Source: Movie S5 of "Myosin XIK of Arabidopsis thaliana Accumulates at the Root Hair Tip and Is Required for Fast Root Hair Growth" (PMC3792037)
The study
The authors ask what the motor protein myosin XIK does in the tip growth of Arabidopsis thaliana root hairs, using live imaging of wild-type and xik mutant hairs, markers for cell compartments and actin, and a tagged YFP-XIK protein.

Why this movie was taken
It shows actin during treatment with 100 nM latrunculin B (LatB), an inhibitor of actin polymerization; a separate movie shows YFP-XIK under the same treatment. One growing root hair expresses YFP-FABD2, which labels long actin filaments and cables in the shank but not the fine actin mesh near the growing tip. The genotype is not stated for this movie (probably wild type). Top: DIC. Middle: YFP-FABD2 epifluorescence, focused on cortical actin. Bottom: white lines are filaments detected by computer from the fluorescence image. The hair tip points right. Frames are 30 s apart; the printed clock runs from -4.0 to 15.5 min, with LatB added at 0 min. At that point the hair shifted and focus had to be re-established. No scale bar.

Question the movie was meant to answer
Do actin organization and root hair growth change after LatB is added, and if so where and when?

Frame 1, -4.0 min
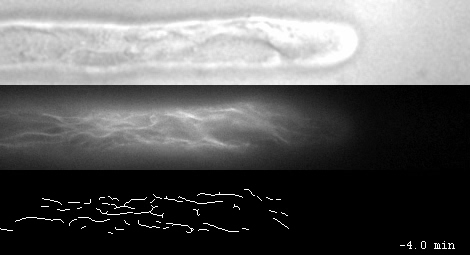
A root hair is a single epidermal cell that elongates only at its dome. Known from other work, myosin XI motors, including XIK, move along actin bundles in the shank and drive the streaming that brings organelles and secretory vesicles forward; nearer the apex, fine, fast-turning-over actin helps focus the exocytosis that adds membrane and wall. LatB sequesters actin monomers, so filaments that constantly repolymerize should suffer before stable bundles do. The experiment therefore asks whether 100 nM LatB disturbs actin and growth together, and where first.

Four minutes before the drug, this hair has the polarized layout of a growing cell, although a single frame cannot show its rate. Cytoplasm fills the smooth, rounded apex, and what is probably the front of the vacuole lies behind it, crossed or bordered by an oblique cytoplasmic strand. YFP-FABD2 marks long cables running mostly lengthwise through the cortical shank, some slanting and converging. They thin out toward the subapex, and the last traced filaments end roughly one and a half hair widths behind the tip. The faint, diffuse signal beyond does not mean the apex lacks actin, because this probe misses the fine mesh there. This is the baseline for judging LatB.

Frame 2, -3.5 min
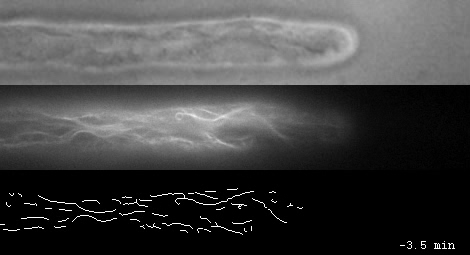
Before any drug, the cortical actin is already being rearranged within 30 s, so movement of cables is part of the baseline and cannot by itself be read as a LatB effect. On the flank of the shank, a cable now dips and rises again where straighter segments lay, and its rear end curls into a small hook; farther back, another cable has bowed. Such bending could come from myosins pulling on or sliding cables, as shown in other Arabidopsis cells, or from streaming cytoplasm, with bundling also possible.

Not every cable is so mobile: the oblique subapical cable and one along the opposite flank keep roughly their positions. A faint lengthwise strand now reaches into the subapex, closer to the dome than the last traced filaments, but a slight focus change could also reveal it. The dome has not measurably advanced, which over 30 s does not show that growth has stopped. The darker DIC exposure makes vacuole movement uncertain.

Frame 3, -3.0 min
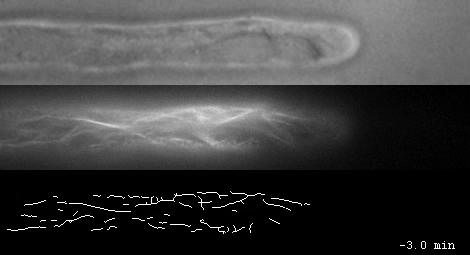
The cortical array turns over within half a minute while keeping its overall lengthwise order, as expected if bundles are continually assembled, dismantled and slid together in an undrugged hair. The hooked rear part of the flank cable is no longer resolved, whereas its forward arm persists as a straight slanting cable. The hook may have unbent, broken up or been carried out of the focal plane, and 30 s sampling cannot separate these. Farther back, one straight, bright cable now stands out where thinner strands converged, which suggests bundling, although a cable moving into focus would look similar.

Toward the subapex, YFP-FABD2 now labels thin strands running forward along one flank, while the oblique cable there has faded to a short traced piece. That cable is therefore less stable than I suggested earlier. In DIC, curved boundaries, probably of vacuole or cytoplasmic strands, are clearer behind the dome, so the interior is probably also rearranging. Any tip advance is too small to call.

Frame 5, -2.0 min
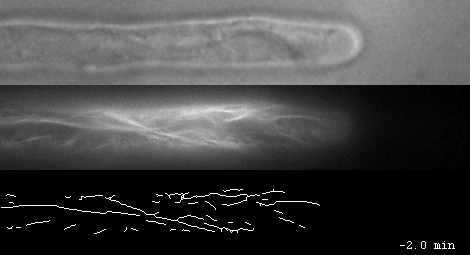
The hair is elongating before the drug arrives: over this minute the dome moves forward by a small fraction of a hair width, while the bulge in the side wall behind it stays put, so this is tip growth rather than drift. In DIC, the probable front of the vacuole sits farther from the apex, leaving more cytoplasm beneath the dome, although a focus change could exaggerate this.

Behind it, the cortical cables reorganize. The bright cable separates into two strands that splay apart toward the rear, one reaching each side of the shank, and run together ahead into a longer cable crossing to the opposite flank. This supports the earlier idea that the cable was a bundle. Its convergence point also lies farther forward, consistent with myosin-driven sliding or zippering, which these frames cannot separate.

In the subapex, a YFP-FABD2 strand now arches forward, and traced filaments still end about one hair width behind the moving tip. Cable renewal therefore roughly keeps pace with growth.

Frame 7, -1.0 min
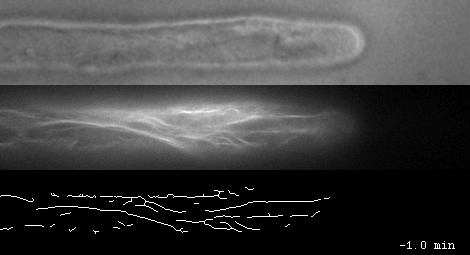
The undrugged cell takes its cables apart as readily as it joins them. The two strands that met in the shank first run side by side and then stand well apart, one bending toward mid-cell while the other ends near the opposite flank, where loose, curved strands now fan forward. The junction I read as zippering was therefore transient, or partly two cables crossing. Loss of crosslinks or myosin pulling could separate them.

Meanwhile a short oblique piece on the other flank lengthens rearward, and by the end of the minute it is continuous with a straight strand reaching the subapex. Joining of existing filaments by sliding is more likely than one filament growing that far, though entry into focus could contribute. YFP-FABD2 cables now approach within about three-quarters of a hair width of the dome, which has advanced only slightly. So the front edge of the cables fluctuates before LatB, and a single retreat later would be weak evidence of drug action. In DIC, the subapical cytoplasm or vacuole boundary also changes shape.

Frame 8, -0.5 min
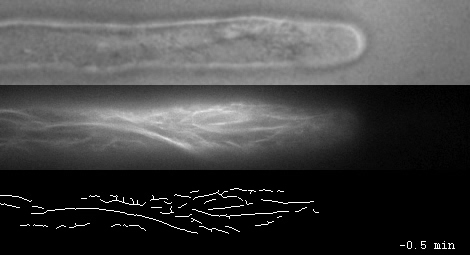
In the last frame before LatB, the hair is still remodelling its cortical actin unevenly: one long bundle holds while its neighbours are rebuilt within 30 s. The cable crossing the shank toward the opposite flank keeps its course, looks thicker and reaches slightly farther forward, probably through added filaments or sliding, although better focus could contribute. Ahead of it, the straight bright flank cable is gone, and bowed strands now enclose a lens-shaped space. They may have splayed from that cable or come into focus, perhaps pushed apart by an organelle or vacuole lobe, but no outline in DIC clearly matches.

In the subapex, the steep cable gives way to shallower strands converging forward. Traced filaments now end about one hair width behind the dome, a small retreat without drug that confirms this edge fluctuates. DIC shows coarser, rearranged cytoplasm behind a smoother apex, consistent with continued streaming. The dome edges forward by only a few hundredths of a hair width, but this continues a steady advance of about 0.06 hair width per minute since -3 min, which is the pace against which any drug effect on growth must be judged.

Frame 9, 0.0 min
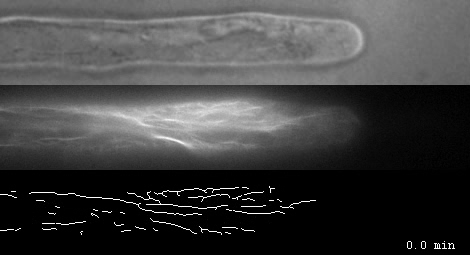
At the moment LatB is added, the hair keeps a dense lengthwise cable array, and nothing here can yet be called a drug effect: inhibitor would barely have had time to enter, and the hair's shift and refocusing alter which cortical cables are seen. The long crossing bundle I described as holding is no longer continuous. Its forward part persists near the opposite flank as a short, bright, arched segment, while its rear arm is lost from view and a different cable follows the other flank before bending into mid-cell. Severing, sliding or tighter bundling could produce this, but so could a tilted focal plane.

The lens-shaped space no longer stands out, as strands now run through that region, so that arrangement was short-lived. The last traced filaments still end about one hair width behind the dome, giving no sign of actin retreat. DIC reveals an elongated outline along one flank, probably a vacuole lobe or cytoplasmic strand. The shift prevents a reading of growth.

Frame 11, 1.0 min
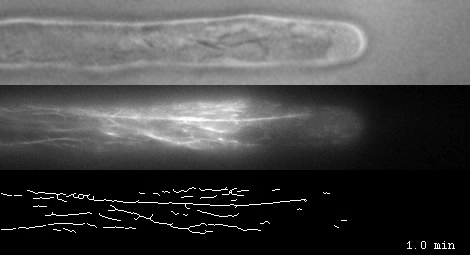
One minute after LatB addition, the hair still joins or aligns cables into long bundles, so the shank's stable actin shows no general loss. A cable already straight in the subapex at the half-minute is now continuous with one running far back along the shank. The short arched segment near the other flank now lies within a longer slanting cable. Sliding and bundling of existing filaments would explain this without much new polymerization, although recovered focus probably contributes.

Ahead of the dense array, fewer YFP-FABD2 strands remain beside this long cable, leaving a more abrupt front edge. That could be early LatB sensitivity of less bundled filaments, but the longest cable still ends only slightly more than one hair width behind the dome, within the pre-drug range. A rounded, cable-poor area also roughly overlaps an outline in DIC, so a vacuole lobe may exclude cables there.

Inside the dome itself, diffuse YFP-FABD2 is about a fifth brighter than at drug addition, while the zone just behind it is not. Probe or labelled actin may be starting to collect at the apex, though refocusing could also raise it. Any tip advance is too small to separate from that refocusing, so neither slowing nor arrest can be claimed.

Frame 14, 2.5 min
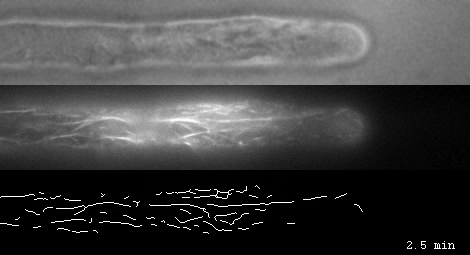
Ninety seconds on, the hair is breaking its longest bundle into shorter, less parallel pieces while keeping plenty of actin in the shank and still elongating. The bundle stays continuous for about the first minute, side strands fanning from its middle; then a diffuse gap opens behind the middle and its forward arm dims. The slanting cable toward the other flank gives way to short oblique pieces, and arched cables appear farther back. LatB could favor this by limiting repair of severed or sheared filaments, but cables also split before the drug, and the blurred gap may partly be defocus.

YFP-FABD2 cables have not retreated: a faint, discontinuous strand now points from the bundle toward the dome, beyond the abrupt front edge I noted, so that edge was not lasting loss. The dome itself keeps brightening, now by about half over its level before LatB, and its rim starts to stand out. Because the zone just behind it does not brighten, this is a local gain of probe, perhaps on apical actin, rather than a brighter image, though settling focus may add to it.

The dome advances by about 0.07 hair width, close to its pre-drug pace, so 2.5 min of LatB has not clearly slowed growth.

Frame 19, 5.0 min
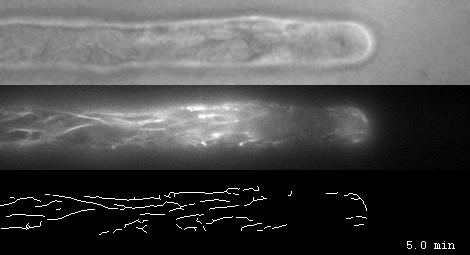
The hair now separates its actin into two zones, and cables in the subapex are lost for longer than before. The strand pointing toward the dome fragments within half a minute and then disappears, so that advance was brief. From about 3.5 min a subapical zone stays nearly free of cables, and the main array ends almost two hair widths behind the tip, beyond its earlier range. Thin subapical bundles that must keep repolymerizing would be lost first under LatB, though the missing focus control weakens this.

Meanwhile YFP-FABD2 goes on gathering in the dome, reaching about twice its pre-drug level by 5 min, and short curved filaments resolve there. Apical actin may be bundling into a form this probe binds, or cortical apical actin may have come into focus; freed probe alone would not make filaments.

The rear shank is still motile: an arched cable hooks, then flattens into long lengthwise strands, while the forward array shortens into thick pieces. In DIC, the boundary near the array's front creeps forward from about 4 min, so the interior is moving too.

The dome advances about a tenth of a hair width over the interval, at little less than its pre-drug pace until about 4.5 min, and then gains almost nothing in the last half minute. Growth may be stopping just as apical labelling peaks.

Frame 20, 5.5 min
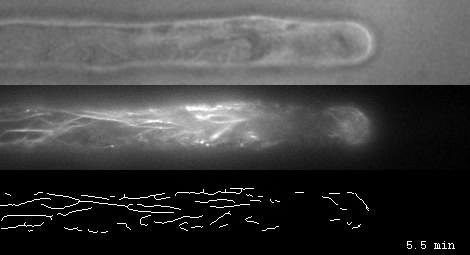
The two-zone layout holds for another half minute, which strengthens the case that subapical cables are being lost rather than flickering. The zone between the main array and the apex keeps only faint scraps, while cables in the rear shank remain long and continuous.

At the front of the array the cell is rebundling what is left. A short thick piece lengthens obliquely until it nearly meets the pointed front of a small actin loop that keeps its shape, while the hooked piece along the nearby flank shrinks to spots. Sliding and coalescence of existing filaments could do this with little new polymerization; the spots could be severed remnants or bundles seen end-on.

At the apex, YFP-FABD2 no longer mainly outlines the dome but fills a rounded patch, with short strands trailing rearward. Apical actin is probably being reorganized, though refocusing across the dome could look similar. DIC shows a sharper curved boundary, possibly a vacuole lobe, near the array's front. The dome does not measurably advance.

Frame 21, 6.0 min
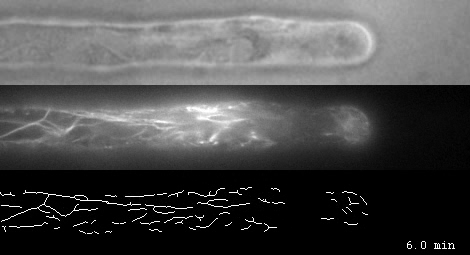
The rear shank is still actively reshaping its actin six minutes into LatB, while the front of the array barely moves. Within 30 s the long lengthwise cables at the rear give way to an angular network: straight segments meet at sharp kinks and branch points, and one cable zigzags across the hair. Straight arms between corners suggest cables pulled taut at attachment points, probably by myosins or streaming cytoplasm, rather than slack filaments buckling. Existing bundles could do this without new polymerization. DIC outlines there also turn angular, so cytoplasmic strands or vacuole surfaces are probably rearranging too, though they do not clearly match the cables.

By contrast, the small loop at the array's front keeps its shape, the oblique piece now curves up to join it, and the thick flank bundle becomes more compact.

The cable-poor subapex persists, with the last array pieces about two hair widths behind the tip. YFP-FABD2 still marks the apical patch, now less sharply outlined, and the dome does not measurably advance.

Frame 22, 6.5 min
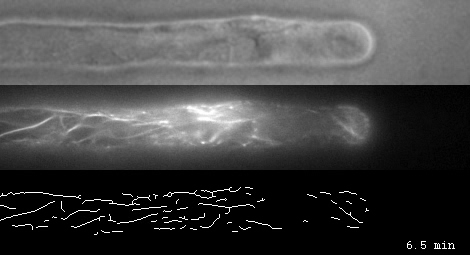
The rear shank undoes much of its angular network within 30 s, but its main cables now carry over from one frame to the next. The long slanting cable survives as a smooth arc, its strut to the upper flank gone, and its front reaches farther forward by roughly a tenth of a hair width or more. The zigzag is reduced to a short oblique piece, and a gently curved cable now runs forward beside it. Released crosslinks or severing, followed by myosin pulling, could do this with little new polymerization. The angular DIC outline there fades too.

The front of the array changes more slowly. The small loop loses its upper arm while its lower arm and the oblique piece stay in place, so the loop was less stable than I suggested.

At the apex, YFP-FABD2 resolves from a patch into a distinct oblique bundle crossing behind the dome, plus signal along its edge. This favours apical actin being bundled into a form the probe binds, though a small focus shift could help reveal it. In DIC, a dark patch beneath the dome resolves into a curved outline, so a compartment may be taking shape near the bundle. A faint strand reaches one flank of the still cable-poor subapex. The dome does not measurably advance.

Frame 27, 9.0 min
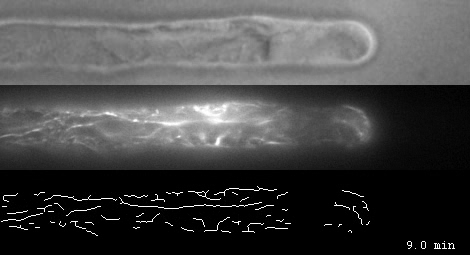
The hair's actin is becoming less dynamic while its interior keeps moving toward a dome that has essentially stopped. Over 2.5 min, most shank cables can be followed from frame to frame, unlike before the drug, when the pattern was largely rebuilt every 30 s. Blocked polymerization would slow turnover this way. A mid-shank bundle becomes continuous by 7 min and persists. Farther back, the smooth arc lasts until about 8 min, then yields to thin, wavy, spotted pieces. Compact YFP-FABD2 spots become clearly more numerous from about 7.5 min, consistent with severing outpacing repair, though some may be bundles seen end-on.

The transverse DIC boundary near the array's front, probably the vacuole front or a cytoplasmic strand, continues forward by about a fifth of a hair width. At 7 min, a crosswise YFP-FABD2 strand briefly lies along it, then dissolves, while cables on the upper flank and in mid-cell extend forward. The array may therefore be carried with the boundary, narrowing the cable-poor subapex without much new polymerization.

At the apex, the oblique bundle shortens and disappears as an arc lining the dome strengthens. In DIC, the curved outline beneath the dome grows into a rounded compartment, which this apical actin partly borders. It could be a vacuole lobe or the nucleus. The dome's forward creep is no larger than the hair's own drift.

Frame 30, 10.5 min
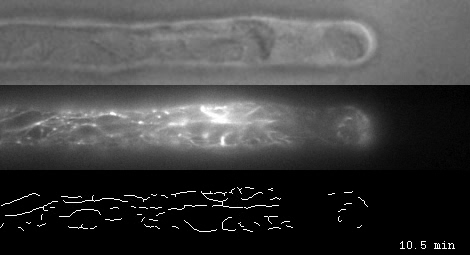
LatB-treated actin is now shifting from long cables toward compact aggregates, while growth stays stalled. Near the array's front, the bright cluster by one flank and the short curved bundle by the other move little for 90 s. The mid-shank bundle joins the cluster but loses its continuous link to the rear. Behind it, YFP-FABD2 marks thinner cables with many bright spots around oval gaps. Severing with poor repair, plus coalescence of remnants, would explain this; some spots could be bundles seen end-on. Most of these spots creep toward the tip, typically by about a tenth of a hair width in the mid-shank, so the remnants are slowly carried forward toward the slower front of the array. Residual myosin pulling or movement of the whole cytoplasm could drive that.

The transverse DIC boundary broadens and curves and stops advancing, so the interior's forward shift was not sustained at that place. The cable-poor subapex persists.

At the apex, the arc lining the dome gives way to a fainter, broken ring, which roughly overlaps the rounded compartment in DIC, now darker and rounder. This could be actin around a vacuole lobe entering the tip, as in other non-growing hairs, although focus may contribute. The dome does not measurably advance.

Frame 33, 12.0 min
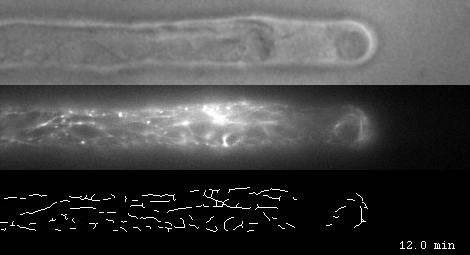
The hair's rear shank keeps losing cable continuity, and its apical actin settles around a rounded body while growth stays stalled. Along the upper flank, a thin cable strung with spots at 11 min fades by 11.5 min into a row of separate YFP-FABD2 spots, either because it breaks or because its thin links leave focus. Spots across the shank are now at or near their greatest number so far. Most creep toward the tip, by about a tenth and at most a fifth of a hair width in 90 s, so they are probably compact remnants moved together by residual myosin activity or slow flow of the cytoplasm. Severing without LatB-blocked repair fits; some remnants may be bundles seen end-on. Nearer the front, the flank cluster becomes more compact, while the short curved bundle and the mid-cell cable ahead of the cluster hold.

In the apex, the broken ring becomes clearer, with a crosswise bundle on its tip side from 11.5 min, and now closely matches a sharper round outline in DIC. This strengthens the idea of actin wrapping an organelle, probably a vacuole lobe, though DIC alone cannot exclude the nucleus or rounded cytoplasm. The dome does not measurably advance.

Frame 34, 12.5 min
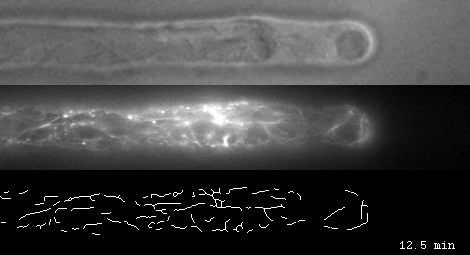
The hair's remaining actin is not simply falling apart: some fragments still connect into cables, along which YFP-FABD2 spots move. On the upper flank, one bright spot advances by about a fifth of a hair width in 30 s and another by roughly half that. Most other shank spots creep the same way more slowly, and those near the front hardly at all. The two fast spots therefore outrun a general slow forward movement of the remnants, which is not whole-cell drift because the side walls stay put. A thin cable now arches through this region and runs forward, straight, toward the flank cluster, so pieces have rejoined or the cable has come back into focus. Myosin-driven sliding of remnants along surviving bundles would explain the fast steps without new polymerization, although streaming could also carry them.

Nearer the front, the short curved bundle loses its curved arm and becomes a compact rod beside the unchanged cluster. At the apex, the ring becomes angular, with a straight oblique strand skirting the rear of the rounded body and extending behind it. The actin probably now pulls taut around the body, whose DIC outline persists. The dome does not measurably advance.

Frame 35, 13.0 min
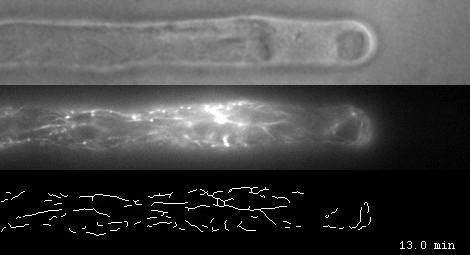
The hair still links the remaining cortical cables together along its upper flank, while no cables return to the subapex. The thin arched cable is now brighter and more continuous, supporting rejoining over simple disintegration, although better focus could contribute. Along it, the brightest YFP-FABD2 spot advances by about a tenth of a hair width. A spot on the neighbouring straight cable shifts back by about half that, too little in one interval to tell from wavering. Most other shank spots keep creeping slowly toward the tip. The remnants therefore still move mainly in one direction, as expected if residual myosin activity or slow flow of the cytoplasm carries them forward along surviving cables. Farther back, the slanting cable has lost its link to the arch, which now ends in a fan of fine strands.

Nearer the front, the cluster now joins the kinked mid-cell cable, while the compact rod stays put. At the apex, the oblique strand shrinks and the ring blurs, yet the round DIC body persists. The taut arrangement was therefore brief, or partly lost focus, and is not needed to hold that body. The dome does not measurably advance.

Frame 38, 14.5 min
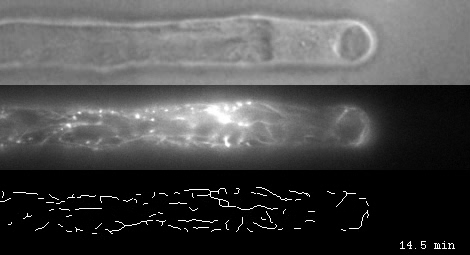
The hair's cortical actin now loses cables on one flank while joining them on the other, so LatB has not frozen the array even though growth stays stalled. On the upper flank, the arched cable is still largely continuous at 13.5 min, then breaks by 14 min into a row of YFP-FABD2 spots; its rejoining was temporary. Most of these spots keep creeping toward the tip, by up to about 0.15 hair width in 90 s, while the spot on the straight cable only wavers.

On the lower flank, short pieces become a long cable by 14 min that rises toward mid-cell and persists, while a short thick bundle forms beside an oval gap. Sliding and bundling of surviving filaments could supply both, with focus contributing. The flank cluster and compact rod hold.

At the apex, the round DIC body becomes sharper and sits snugly beneath the dome, while the surrounding actin changes from a tip-side bundle to a lower arc and a short rear strand. Its actin wrapping is therefore mobile. The dome does not measurably advance.

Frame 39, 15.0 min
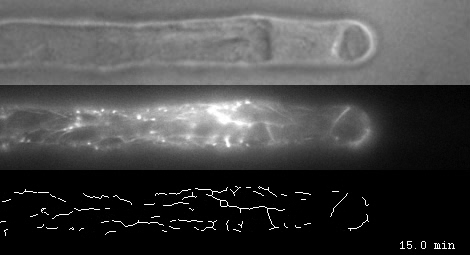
Straight, probably tensed actin strands form again on and around internal compartments, while growth stays stalled. At the apex, the short rear strand lengthens into a straight, oblique YFP-FABD2 bundle along the back of the round body, and that side of the DIC outline now looks flatter. Tension in the bundle may be pressing on the body, or the bundle may simply follow a deforming vacuole lobe. The straight arrangement seen at 12.5 min therefore recurs.

Farther back, a steep strand descends from the persistent mid-cell cable roughly along the transverse DIC boundary, as briefly happened at 7 min. In the rear shank, the straight cable above the oval gap dims, while bright spots line up into a stepped bundle that trails fine strands rearward. Sliding and coalescence could do this without new polymerization, with focus contributing. Upper-flank spots farther forward barely move, the flank cluster and rod hold, and the subapex stays cable-poor.

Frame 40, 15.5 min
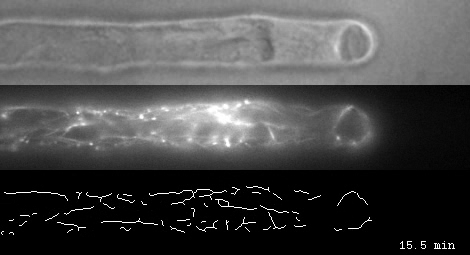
The hair ends the movie still rearranging its surviving actin while making no measurable tip advance. In the rear shank, the spotted, stepped bundle smooths into a continuous curved cable, and the wavy lower-flank cable straightens. Bundling plus myosin pulling could do this without new polymerization, though focus may contribute. Several upper-flank YFP-FABD2 spots creep forward by about 0.05 hair width while a neighbour stays put, so the slow transport toward the tip probably persists. The flank cluster and rod hold.

At the apex, the straight rear strand gives way to a peaked arc over the round body, which remains in DIC as an upright oval, dark in YFP-FABD2. Any flattening by that strand was therefore temporary, and the body does not depend on it.

Overall, apical labelling rises over the first 5 min and subapical cables thin from about 3.5 min, while growth holds near its pre-drug pace until about 4.5 min and has nearly stopped by 5 min. Shank cables turn over more slowly and break into spots from about 6 to 7.5 min. This order fits LatB hitting dynamic actin first, but one refocused hair without a solvent control cannot prove it.

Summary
A root hair is one cell that elongates at its dome. From other work, actin cables in the shank carry myosin-driven streaming, and fine apical actin helps focus exocytosis. Before LatB this hair grew steadily by about 0.06 hair width per minute while its YFP-FABD2 cables were largely rebuilt every 30 s, their front fluctuating about 0.75 to 1.5 hair widths behind the dome. After LatB, long cables persisted at first. Signal in the dome rose from about 1 min and doubled by 5 min, resolving into short filaments, while from about 3.5 min the subapex lost most cables. The dome kept most of its pre-drug pace until about 4.5 min, then nearly stopped by 5 min. From about 6 to 7.5 min shank cables turned over more slowly and broke into spots, which crept toward a persistent bright cluster. A rounded body formed beneath the dome from about 6.5 min and became ringed by actin. Slow rearrangement continued to 15.5 min, when faint strands again entered the still sparse subapex.

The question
The movie answers it partly. Both features change. Actin changes first at the apex (from about 1 min, though refocusing blurs the onset) and in the subapex (from about 3.5 min). Growth then stalls rather abruptly between 4.5 and 5 min; the little advance afterwards is within the hair's drift. Slower turnover and fragmentation in the shank come last, from about 6 to 7.5 min, with spots most numerous after 10.5 min. The companion hair expressing YFP-XIK under the same treatment supports a drug effect: its tip signal drops by nearly half within a minute and its growth stops at about 5.5 min. In other work, even 10 nM LatB removes fine root hair actin but spares thick bundles (PMC2694364) and slows growth by about a third (PMC11178823). LatB is therefore the likely cause, but there is one hair per marker, no solvent control, and a shift and refocus at 0 min. The probe also misses the fine apical mesh.

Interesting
First, YFP-FABD2 signal doubles in the dome under an inhibitor of polymerization, while the zone just behind does not brighten over the same 5 min. With 10 nM LatB, others saw this type of probe fade at the apex (PMC2694364). Surviving filaments may bundle into a form the probe binds, or freed probe may bind remaining actin. I am confident of the signal but only moderately of bundling, because focus matters. Confocal stacks with Lifeactin-type and FABD2 probes, plus solvent controls, would test this.

Second, the rounded body appears after growth stalls and persists while its actin ring changes shape. A similar compartment forms beneath the dome of the YFP-XIK hair within about 2.5 min of LatB, before that hair stops growing, and excludes YFP-XIK, so stalled growth is not needed for it. It may be a vacuole lobe or possibly the nucleus. Tonoplast and nuclear markers would decide, and stopping growth without LatB would show whether actin loss is needed.

Third, as turnover slows, most shank spots creep toward the tip at roughly 0.03 to 0.07 hair width per minute, more slowly near the front cluster. Residual myosin pulling or slow movement of the whole cytoplasm could explain this; I am fairly sure of the motion, unsure of the cause. Faster imaging in wild type and xik, with a streaming marker, would help.

